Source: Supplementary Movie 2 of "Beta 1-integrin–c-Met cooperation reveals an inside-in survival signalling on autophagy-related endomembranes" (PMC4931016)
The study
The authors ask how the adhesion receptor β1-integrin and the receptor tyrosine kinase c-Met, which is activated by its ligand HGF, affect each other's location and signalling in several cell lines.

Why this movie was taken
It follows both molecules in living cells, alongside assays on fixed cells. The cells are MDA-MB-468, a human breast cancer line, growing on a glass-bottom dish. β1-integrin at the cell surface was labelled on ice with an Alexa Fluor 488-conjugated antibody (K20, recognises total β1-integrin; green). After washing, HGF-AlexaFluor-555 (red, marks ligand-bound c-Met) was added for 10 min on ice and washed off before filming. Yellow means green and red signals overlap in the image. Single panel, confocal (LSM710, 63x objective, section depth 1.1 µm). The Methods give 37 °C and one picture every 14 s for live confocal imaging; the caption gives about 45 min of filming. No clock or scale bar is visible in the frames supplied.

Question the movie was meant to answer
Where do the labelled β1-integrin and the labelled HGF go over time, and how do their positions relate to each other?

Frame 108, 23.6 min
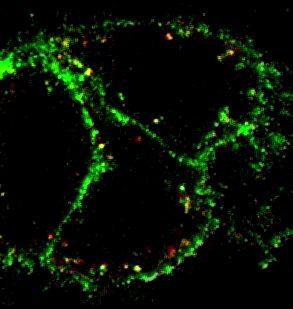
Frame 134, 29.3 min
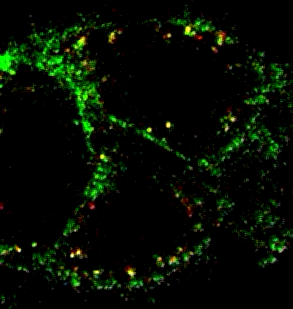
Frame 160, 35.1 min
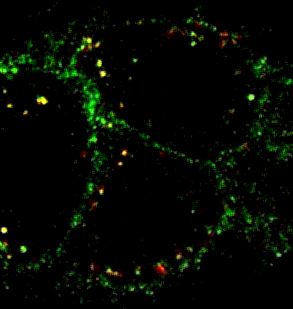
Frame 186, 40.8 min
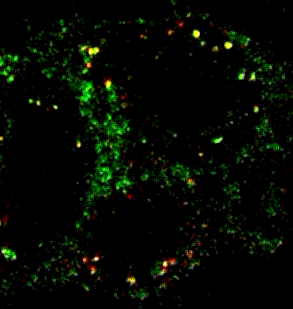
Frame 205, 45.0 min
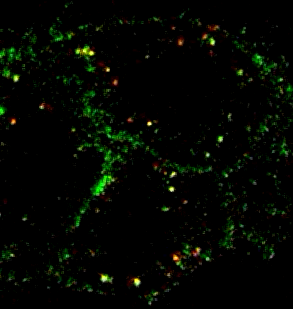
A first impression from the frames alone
The lower cell's wedge closes and the left-hand and upper cells appear to gain a longer shared contact. Seen: in the first 15 min the left-lower and upper-lower contacts run apart, with a wedge of lower cell reaching up between the neighbours. From about 20-27 min the two lines converge, and by 37-42 min they form one broad integrin band whose meeting point with the upper-lower contact lies much closer to the lower cell. The meeting point moves partly back by 45.0 min. The lower cell's dark interior also shrinks in section at 37-42 min while the upper cell's stays large, which a uniform focus shift does not readily explain. The notes record only broadening and sliding. Inference: the cells may be zippering together and squeezing out the lower cell's process, or the lower cell may be changing height. Established: prolonged HGF exposure loosens and scatters many epithelial cells, so early contact lengthening would be an interesting contrast.

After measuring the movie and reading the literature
A wedge between two cancer cells slowly closes
In one small group of breast cancer cells, the tip of a cell wedged between two neighbours disappears over about 15 minutes as their border seems to lengthen, but much of the broad band and the smaller cell seen near the end comes from a sudden focus change.

No z-stack, membrane marker or untreated cluster exists for this movie, so neither the mechanism nor a role of HGF can be tested. What follows concerns one wedge at one three-cell junction.

The lower cell begins with a blunt process reaching up between its left and upper neighbours. From about 20 to 36 min the two lines flanking it approach and merge, first at y=100 and then at y=115, and the meeting point moves toward the lower cell.

Focus changed over the same period. A debris spot beside the cluster fades from over 100 to below 10, then returns in one frame, 166, at the same place; basal speckle in the lower cell returns at frame 168. This allows a rough comparison of like planes. At y=110 the wedge is open in 30 of 30 early low-plane frames and 0 of 3 late ones, and in 34 of 34 earlier and 4 of 12 late mid-plane frames. Averaged profiles give the same picture at y=110 and 120. During brief early focus changes the gap at these rows was wider away from the glass, the reverse of what was seen during the later drift. A stationary slanted junction explains this poorly.

Several results count against a simple zip. At y=100 two lines reappear in 10 of 12 late mid-plane frames, perhaps a remaining pocket, a split band or endosomes. At y=120, 2 of 3 late low-plane frames read as open, though their average is a single peak. The one-frame focus step at frame 43 widens rows 110-125 but not 140. Late single frames are noisy. I therefore put a real change of cell shape at about 70%, down from my first estimate.

The late claims are weaker. The broad band appears with the refocus. The lower cell's dark area shrinks in the same three frames while the upper cell's does not, but the same selective loss occurred when focus dropped at frames 23-26. It therefore does not argue against focus.

The paper uses the movie only for co-trafficking. Figures 1, 3 and 5 and Supplementary Figures 1 and 5, which I viewed, contain no contact measurement. Fluctuating junction length and elongating endothelial junctions are already described. What is left is one more, uncontrolled instance in a cancer line.

Seen: lines merge in section and focus is reset. Inferred: the process withdraws or the upper cell spreads. Untested: zippering, height change and HGF as cause. Z-stacks of treated and untreated clusters would decide.

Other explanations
1) Pure focus drift through a slanted three-cell line (about 25%). For: drift is demonstrated and overlaps the closing; lines reappear at y=100 late. Against: returning to the low plane does not reopen y=110 (0 of 3), and earlier focus changes move the gap the other way at y=110-120. Tilt could have changed, and the markers match the plane only roughly.
2) Lower cell changes height or rounds up (included within the 70%; about half of it). For: a retreating process. Against: its selective late area loss also occurred at f23-26 on refocus, so that loss is not evidence. Not separable without z-stacks.
3) HGF-driven zippering of left and upper cells (about 7%, within the 70%). For: timing only. Against: no control, no adhesion marker, one junction; warming, antibody and light share the timing.
4) Fading or uptake of integrin hiding the wedge (about 5%). For: mean green falls about sixfold. Against: both lines approach each other before merging.
5) Stage jump or splice: only at f9-10; rejected for f94-205.

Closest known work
PMC5703647 (opened in part), nearest: in the fly notum junction lengths fluctuate and some reach reversible neighbour exchange. Same: contacts shorten and lengthen as vertices move. Different: tissue, marker, many junctions, no HGF.
PMC6119192 (opened in part): endothelial junctions elongate through oscillating junction-based lamellipodia (median 6 min). Same: a shared contact lengthening. Different: zebrafish endothelium, known actin mechanism.
PMC7140442 (opened in part): EGF reorganises IAR-20 contacts in 5-15 min. Same: early remodelling after a growth factor. Different: ligand, cells, loosening.
PMC5379206 (opened in part): HGF alters stress and migration in MDCK islands over hours. Same: HGF and cell groups. Different: scale and readout.
Left as new: only one instance in MDA-MB-468 after HGF.

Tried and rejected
Watershed lengths: ambiguous early vertex, leaking lower cell late; trend only. Wide debris window picked up vesicles; replaced by a fixed small window. An apparent single jump of the y=145 gap was withdrawn: old and new lines coexist at f167. The claim that the f43 step widens the whole wedge was narrowed to y=110-125. The claim that selective shrinkage excludes focus was rejected. The upper-lower-right vertex also moved, x about 162 to 227 from f11 to f203, showing the cluster as a whole changes shape or drifts; it was not focus-matched. No duplicate frames. HEK Movie 5 was only viewed, not measured. No µm conversion: no scale bar.

